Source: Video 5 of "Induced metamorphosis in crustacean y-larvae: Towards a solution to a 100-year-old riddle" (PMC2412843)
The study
Y-larvae are planktonic crustaceans whose adults are unknown. The authors collect non-feeding y-nauplii off Sesoko Island, Okinawa, rear them to the last known larval stage (the y-cyprid), expose single y-cyprids to candidate metamorphosis-inducing compounds, including the crustacean molting hormone 20-hydroxyecdysone (20-HE), in seawater at 24–28°C, and follow them by photography, video and electron microscopy.

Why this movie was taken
It follows up one live animal of the stage after the y-cyprid, which the authors call the ypsigon, 48 h after it left its y-cyprid. The 20-HE range used was 1.04–2.08 µM. Single panel, light microscopy, unstained, no fluorescent marker; colours are natural pigment and illumination. The paper photographs this specimen in side view. It describes an elongated dark mass of cells filled with fat globules in this stage, possibly a vestige of the gut. The exact species, frame interval, playback speed and scale are not given; there is no clock or scale bar.

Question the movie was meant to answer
What does the animal look like and do at this age, both in its outer covering and in its body?

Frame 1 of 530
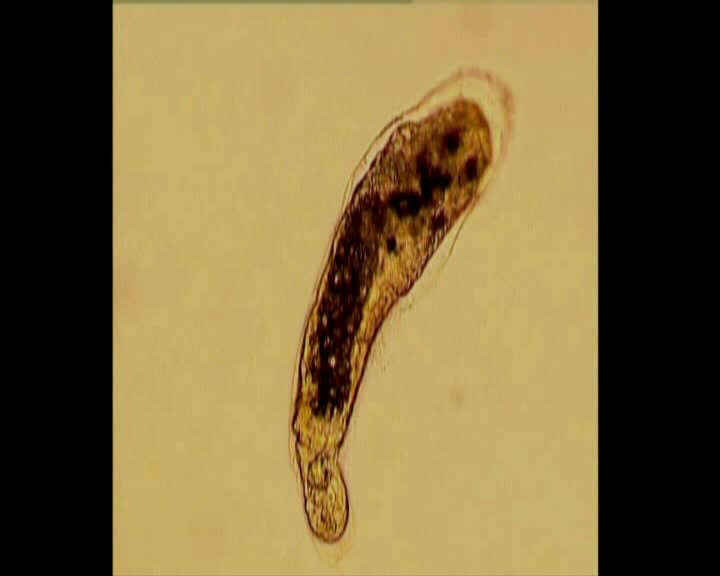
The animal is an ypsigon, the simplified stage that a y-cyprid gives rise to when exposed to 20-hydroxyecdysone. In arthropods generally, this hormone binds the ecdysone receptor–RXR pair in epidermal cells, which detach from the old cuticle (apolysis) and secrete a new one. Here the same signal pushes a swimming, limbed and eyed larva into a soft, slug-like body, which resembles the endoparasitic stages of some parasitic barnacles and hints at a parasitic adult. The movie asks what that body and its covering are doing 48 h later.

The ypsigon shows no limbs or clear segments, only a tapering trunk with a constricted, rounded narrow end. A thin transparent cuticle stands off from the body, widest around the broad end and faintly visible beyond the narrow end, so the epidermis has probably separated from it and the animal may be preparing to moult. Along the trunk lies the elongated dark mass of cells, studded with bright, refractile globules that fit its described fat; as a possible gut vestige, it could fuel a non-feeding animal. Dark pigment clumps in the broad end, probably anterior, may be remnants of larval eyes, though this view cannot prove it. Whether the muscles are working cannot be judged from one frame; the bent trunk could be posture or contraction.

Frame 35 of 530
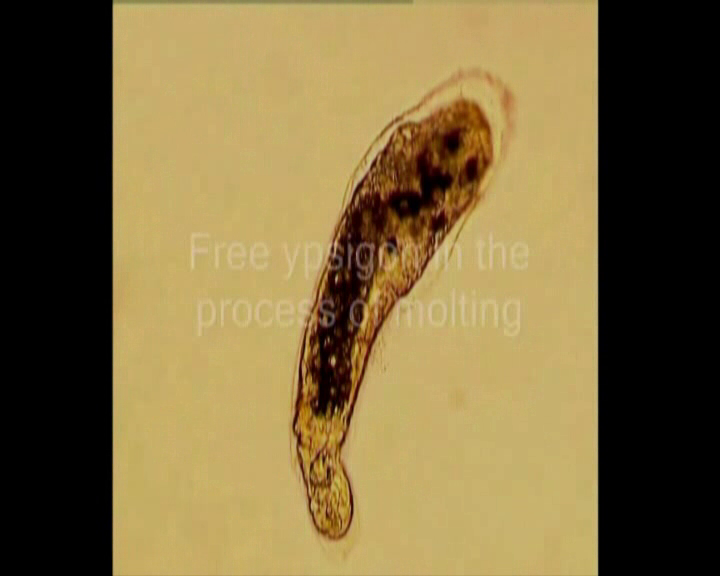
The ypsigon is alive and moving its body wall, but only locally. The narrow end swings slightly toward the concave side of the trunk and its tip draws in a little, deepening the notch at the constriction, while the broad end and the fat-filled mass stay in place. Because the rest of the body does not move with it, passive drift is unlikely; trunk muscles near that end have probably contracted on one side, with body fluid and soft tissue passing on the force. This begins to answer the first note's doubt about the muscles, though one small bend does not yet show a rhythm.

The authors' caption describes this free ypsigon as molting, which supports reading the loose transparent layer as old cuticle already separated from the epidermis. That layer has not visibly split or slipped; its faint edge beyond the tip shifts with the body. In other arthropods such movements help work an animal out of its old cuticle, and they may do so here.

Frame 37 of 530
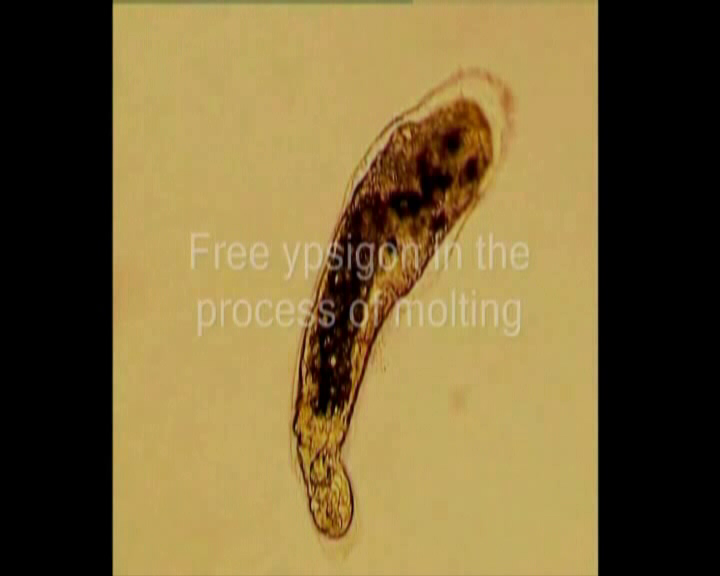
The ypsigon does not visibly change over these two frames. The narrow end stays bent toward the concave side with its notch still deep, and the fat-filled mass and the pigment clumps of the broad end keep their places. Any difference at the tip is too small to count as a new contraction.

So short an interval cannot tell whether trunk muscles are actively holding the bend or the animal is resting between movements, and it adds no evidence for a rhythm. The loose cuticle still surrounds the body with the same wide gap around the broad end and no visible split, so the animal remains inside its old covering and shedding has not visibly advanced.

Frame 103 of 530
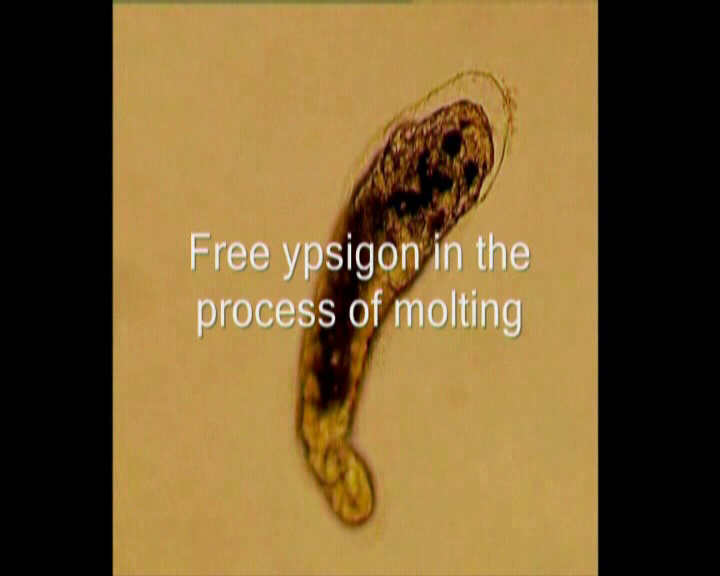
The ypsigon keeps bending its narrow end toward the concave side, in one slow, steady sweep with no visible return stroke. The broad end and most of the fat-filled trunk stay in place, so the movement is still local. This makes rest between movements, left open in the last note, less likely: longitudinal muscle on the concave side is probably shortening gradually, with body fluid stiffening the soft tip so that it swings rather than collapses. A single sweep in one direction still shows no rhythm.

At the broad end, now in sharp focus, the old cuticle is a thin, apparently unbroken hood with a clear gap around a distinct body surface. That supports complete separation there, with the new surface probably already formed underneath. Small irregularities on the outside of the hood's concave side could be attached particles or creases. The pigment resolves into several compact clumps, one nearly round, which fits eye remnants without proving it. The cuticle along the narrow end has faded only with the focus shift, so shedding cannot be inferred.

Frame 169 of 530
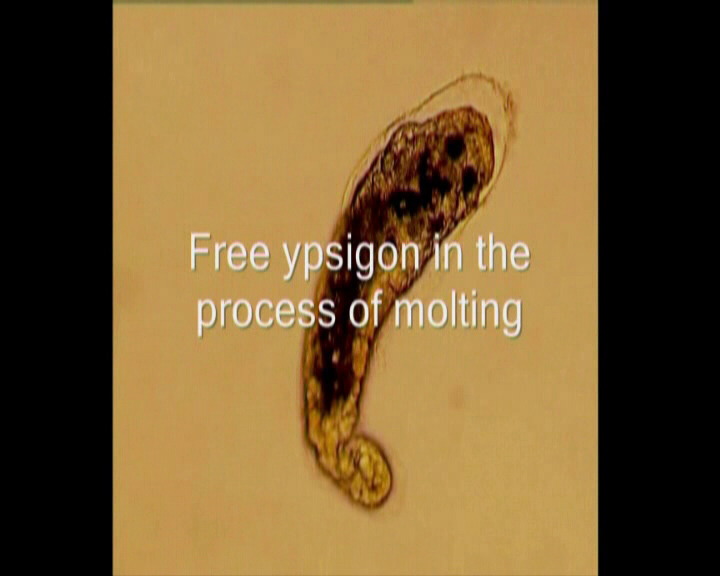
The ypsigon carries the same one-way bend further, curling its narrow end into a tight hook. The tip swings up toward the concave flank and the notch closes into a deep crease, with no return stroke. Muscle on the concave side is probably still shortening slowly while the opposite wall stretches. The tip looks shorter and rounder but does not collapse, which fits a soft, fluid-filled body wall, though some of the shortening may be foreshortening. The fat-filled mass does not enter the hook, so it is probably carried passively.

The hooked end contains pale, rounded compartments, perhaps large cells or fat globules, visible now that it is back in focus. The broad end begins to move too: its front pigment clumps draw back slightly while the rear of the fat-filled mass stays put. The intact-looking cuticular hood comes back nearly as far, so the gap in front of the body hardly changes and withdrawal inside the covering cannot yet be claimed. No split or shedding is visible.

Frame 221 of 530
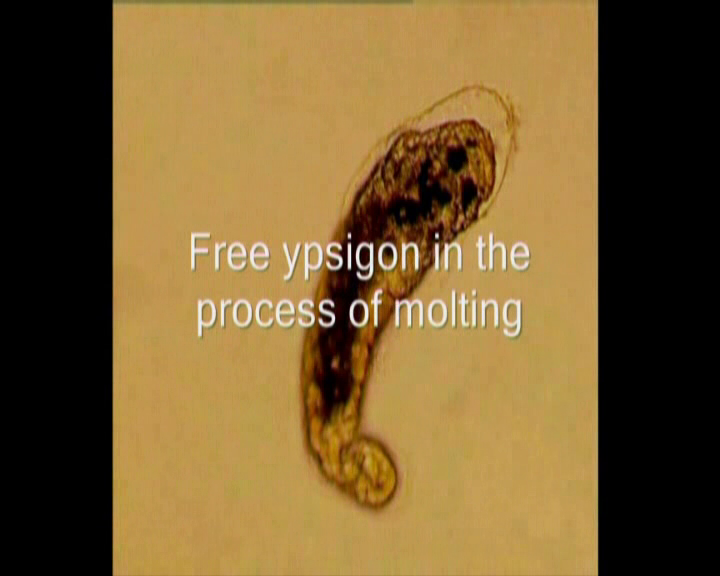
The ypsigon tightens its hook a little more early in this interval and then mostly holds it, while its broad end creeps back toward it. The front pigment clumps move slightly toward the fat-filled mass, whose rear stays put, and the span between the two ends falls by about 3%. Muscle activity is therefore probably no longer confined to the narrow end, with longitudinal muscles pulling slowly on a fluid-filled body of nearly constant volume. Foreshortening of the curling hook could account for part of the loss.

The larger jump in the last few frames is mostly not the animal's doing. Pigment clumps, fat-filled mass and hook all set off together, and a speck lying apart from the animal in the background goes with them, so the dish or the field of view was probably shifted.

The old cuticular hood follows the creeping front, with at most a slightly wider gap and no split. It is probably still held to the animal farther back, or dragged by trapped fluid. The slow shortening shows no relaxation and does not establish peristalsis.

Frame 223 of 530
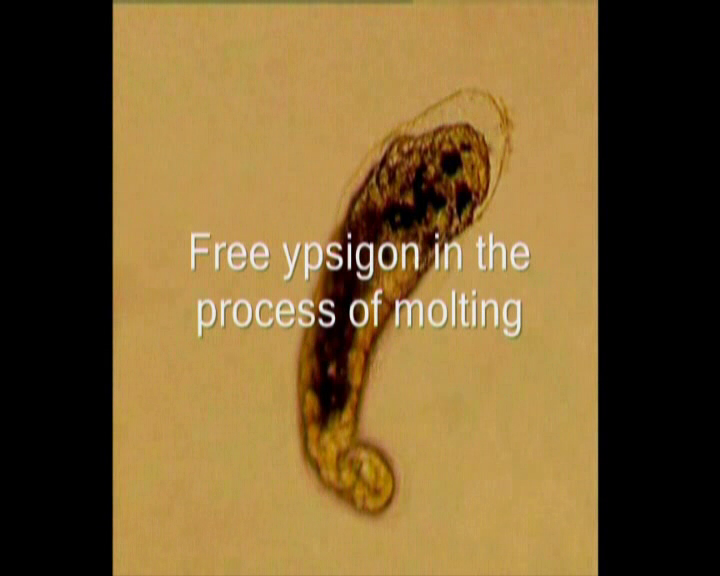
The ypsigon shows no contraction here; it is carried as a unit. The pigment clumps, fat-filled mass and hooked tip all move a short way in nearly the same direction, and the separate speck in the background moves with them by about the same amount, so the dish or field of view is probably still being shifted. The broad end moves slightly more to one side than the hook does, which could be a small tilt of the body. The hook stays tightly closed, its muscles probably still holding it, and the trunk gets no clearly shorter.

The loose cuticle travels with the body, keeping its gap and showing no split, so shedding has not visibly advanced.

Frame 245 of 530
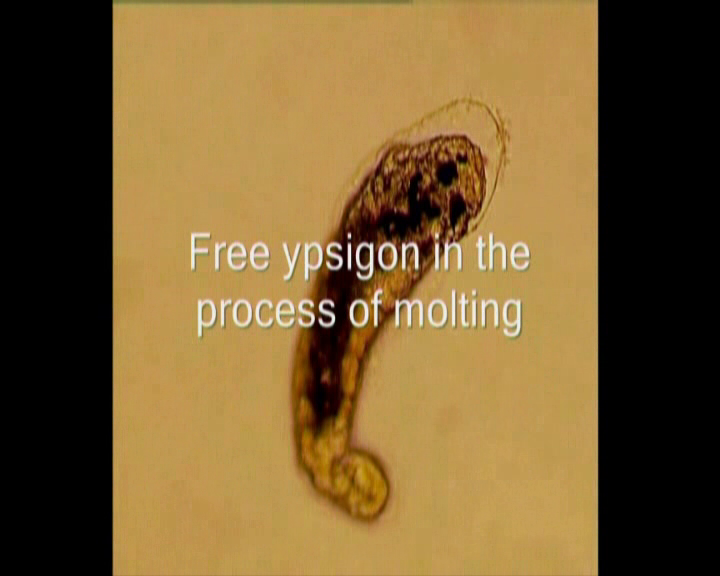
The ypsigon is carried along for the first few frames of this interval, again together with the background speck, and then lies in place while its slow shortening resumes faintly. Once the shift has ended, the front pigment clumps still creep back a trace against the rear of the fat-filled mass, and the span between the two ends falls by about 1%, too little to separate confidently from tilt. The hook neither opens nor tightens clearly, so the muscles on its concave side are probably holding tension, although a passively stable curl would look the same.

With the broad end in better focus, its surface beneath the old cuticle looks finely crinkled. Many arthropods fold their new cuticle before moulting, and that may be the case here, but contraction could also wrinkle a soft body wall. The small irregularities on one side of the hood travel with it, so they are attached particles or creases of the cuticle rather than debris drifting past. The hood keeps nearly the same gap and shows no clear split.

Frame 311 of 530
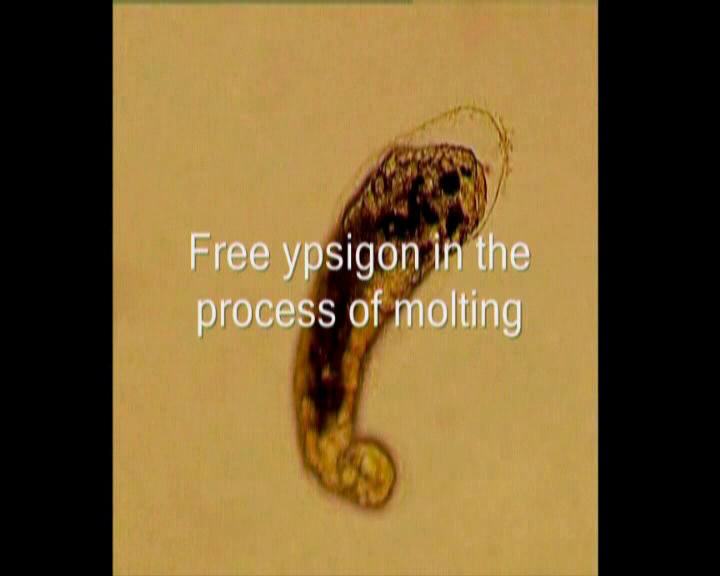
The ypsigon goes on contracting slowly, now clearly shortening its body from both ends. The broad end moves back along the trunk while the hook curls up a little farther toward the concave flank, and the rear part of the fat-filled mass between them hardly moves. The background speck stays put and drift cannot bring the two ends together, so this firmly supports muscle activity beyond the narrow end; slight tilting could add some foreshortening. The span between the ends falls by about 6%. Longitudinal muscles are probably shortening the trunk against its body fluid.

Within the broad end, the foremost pigment clumps move back toward clumps that barely move, and the front margin flattens, so the soft tissue itself is being compressed. Rounded outlines crowd beneath that surface, so the crinkling I described may partly be bulging cells or globules rather than folded new cuticle.

The old cuticular hood comes back less than the front margin does, so the gap in front of the body widens by roughly a quarter. The body is thus probably drawing back a little inside a covering still held farther down the trunk. No split is visible, the animal remains enclosed, and no relaxation has followed to make a rhythm.

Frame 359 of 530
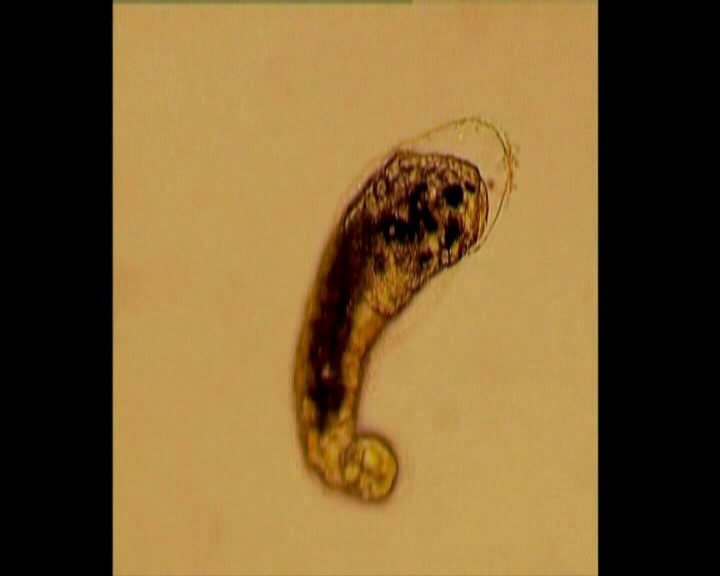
The ypsigon keeps shortening slowly from both ends, with no relaxation yet, so this looks like one sustained contraction. The broad end moves back along the trunk and the hook curls a little farther up toward it, while the rear of the fat-filled mass stays almost still. The front pigment clumps again move back much more than the hindmost clumps. The front margin now slopes because its concave side is drawn back more than the opposite shoulder. Longitudinal muscles are therefore probably pulling harder on the concave side, bending the broad end as well as compressing it, although slight rolling could add to the slope.

With the caption gone, the globule-packed tissue of the broad end shows a rounded rear edge on the concave side, beside the dark mass and ahead of smoother trunk tissue. This suggests distinct internal tissues, though their identity is unclear.

The cuticular hood follows the front backward without visibly splitting, so the contraction still has not freed the animal.

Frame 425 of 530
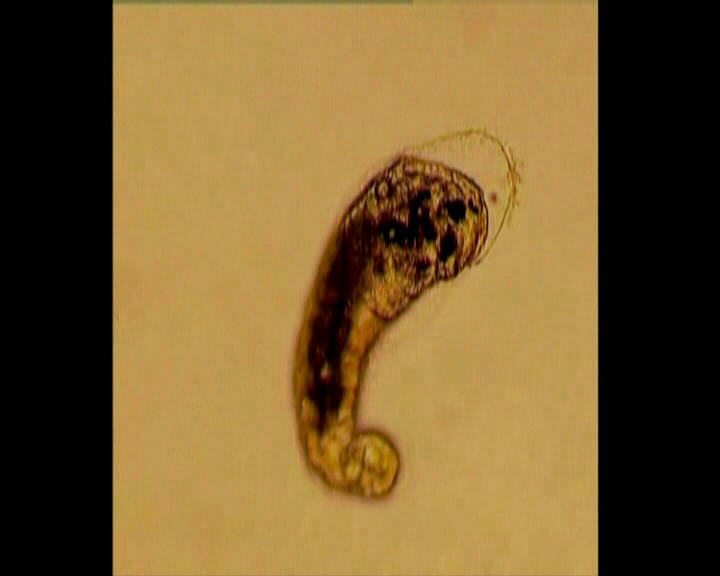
The ypsigon draws its broad end farther back and toward the concave side, then almost stops without relaxing. The foremost pigment clumps move back clearly during the first part of the interval and barely afterward. The hindmost clumps and the convex shoulder move much less, and the rear of the fat-filled mass stays put. This repeats the earlier asymmetry, so longitudinal muscle on the concave side is probably still pulling harder. The front now slopes evenly, with fine curved lines just inside its concave edge, probably creases in compressed soft tissue. The hook creeps up only slightly.

The near-stop could be a pause with muscle holding tension, or a limit set by compressed tissue and body fluid; one such halt cannot tell which. Slight rolling could still exaggerate the bend.

The cuticular hood again follows, as does a small particle in the gap that lies just off the body surface, which fits dragged fluid but could mean the particle is stuck to the cuticle. No split is visible.

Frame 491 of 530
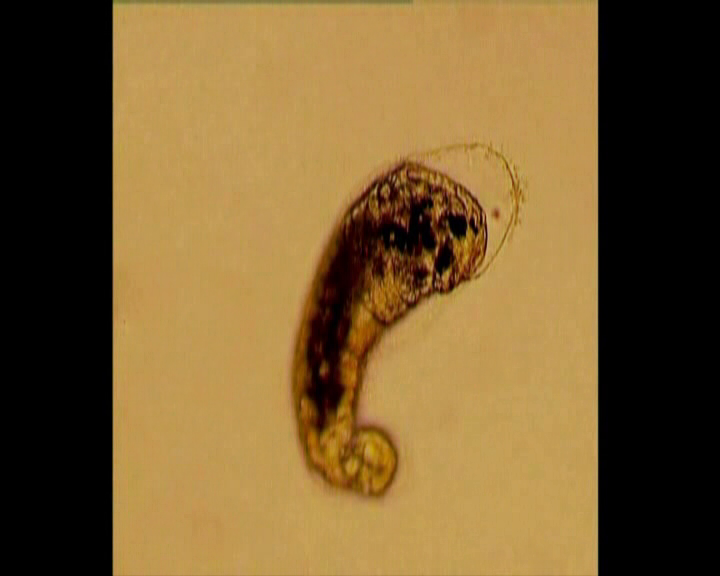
The ypsigon starts moving again, so the near-stop was a pause rather than a limit. It bends its broad end farther toward the concave side, moving most early in the interval and then slowing without stopping clearly or relaxing.

Bending now outweighs compression. The foremost pigment clumps swing back around the hindmost ones with little change in the distances between them, while the convex shoulder shifts less and the rear of the fat-filled mass stays put. Longitudinal muscle on the concave side is therefore probably shortening again while the opposite wall resists, and body fluid lets the front turn rather than simply shrink. A slight roll could add to the swing. The hook only creeps upward, so activity is concentrated at the broad end.

The cuticular hood turns with the front. The small particle in the gap follows too, with clear space between it and the body, so it is probably suspended in the trapped fluid or stuck to the cuticle rather than fixed to the body. The gap stays wide and no split appears, so the animal has still not begun to leave its old covering.

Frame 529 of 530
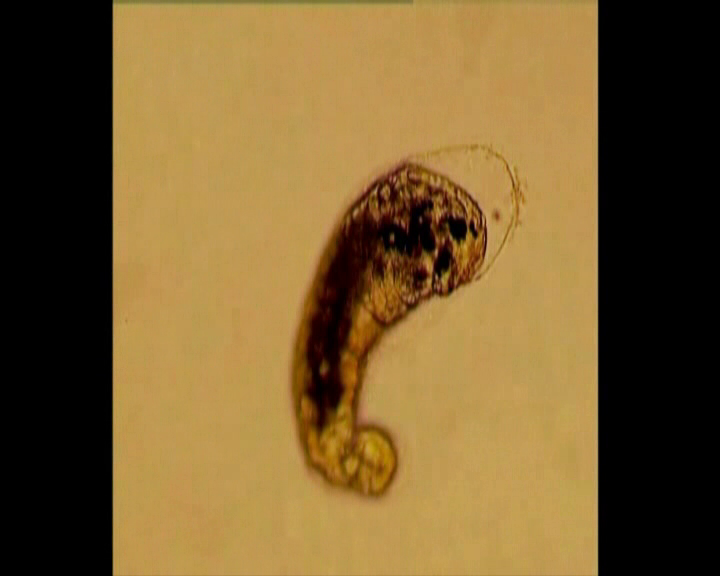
The ypsigon nearly stops moving and holds its bent, shortened posture to the end of the movie. The front pigment clumps and front margin creep back only a trace toward the hook, while the hook and the rear of the fat-filled mass stay put. Muscle on the concave side is therefore probably holding tension with little further shortening, though compressed tissue could also keep the bend passively. The earlier near-stop proved to be a pause, so this need not be the end of the contraction.

The movie thus shows slow bending of both ends and shortening of the trunk, but no clear relaxation and so no complete cycle or peristalsis. The cuticular hood barely moves now and shows no split, but the gap between it and the front of the body is clearly wider than at the start. At 48 h this animal can move its soft body inside a loosened covering and has probably drawn its front back a little within it, without visibly beginning to shed it.

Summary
The ypsigon is a limbless, soft-bodied stage produced when a y-cyprid responds to 20-hydroxyecdysone. In arthropods generally, this hormone makes the epidermis separate from its old cuticle and secrete a new one. Here a loose transparent cuticle surrounds the body, with a wide gap at the broad end.

With no clock, times are frame numbers. The animal bent its narrow end toward the concave side by frame 35 and curled it into a hook by about 169, while the broad end began to creep back. A jump of the whole animal at about 217–230 was passive, because a background speck moved with it. From 245 to 359 both ends drew together while the rear of the fat-filled mass stayed nearly still; the broad end then bent further, with a pause near 425, and had almost stopped by 529. End-to-end span fell by 27%, much of it through bending. Longitudinal muscle working against body fluid probably drives this. The cuticular hood followed the front incompletely, so the gap widened, and it never visibly split.

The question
The movie answers partly. At 48 h the animal is alive, slug-like, without visible limbs or clear segments, and contains an elongated dark mass with refractile globules (frame 1). Its body bends and shortens slowly (1, 103, 169, 359, 529), without relaxation or a complete peristaltic cycle. Its outer covering is a thin cuticle standing clear of a distinct body surface, best seen at 103, 359 and 529, which supports the authors' caption of molting. Newly escaped ypsigons in the authors' companion movies show no such wide hood, so this one has probably come loose since escape. The movie does not show shedding, prove that a new cuticle lies beneath, or establish what the dark mass is. It also cannot show whether the movements serve molting, locomotion or neither.

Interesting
1. The hood follows the retreating front yet stays rounded, and the gap ahead of the body grows by roughly 40% over the movie, most clearly from 245 to 311. A small particle that lay against the body margin ends up clear of it. The body may be partly withdrawing inside a covering still attached farther back. Confidence in the widening is good, in its cause moderate, because rolling could contribute. Test: image in three dimensions until shedding, then section the cuticle for attachment sites.

2. Both ends bend toward the same side without relaxing, whereas a younger ypsigon in a companion movie bends and straightens its front repeatedly within one clip. This could mean tonic, one-sided muscle activity that helps loosen the cuticle, or a decline in a failing animal. I am sure of the movement, unsure of its cause. Test: label muscle with phalloidin, film for longer, and compare with relaxant-treated animals.

3. Compact pigment clumps persist in the broad end, and during the 245–359 contraction the front ones move toward the hindmost. In the authors' movie of escape, the pigmented end leaves the y-cyprid first, so it is very probably anterior. The clumps could be eye remnants carried in deformable tissue; confidence in that is low. Test: follow them from the y-cyprid, then use electron microscopy and opsin staining.

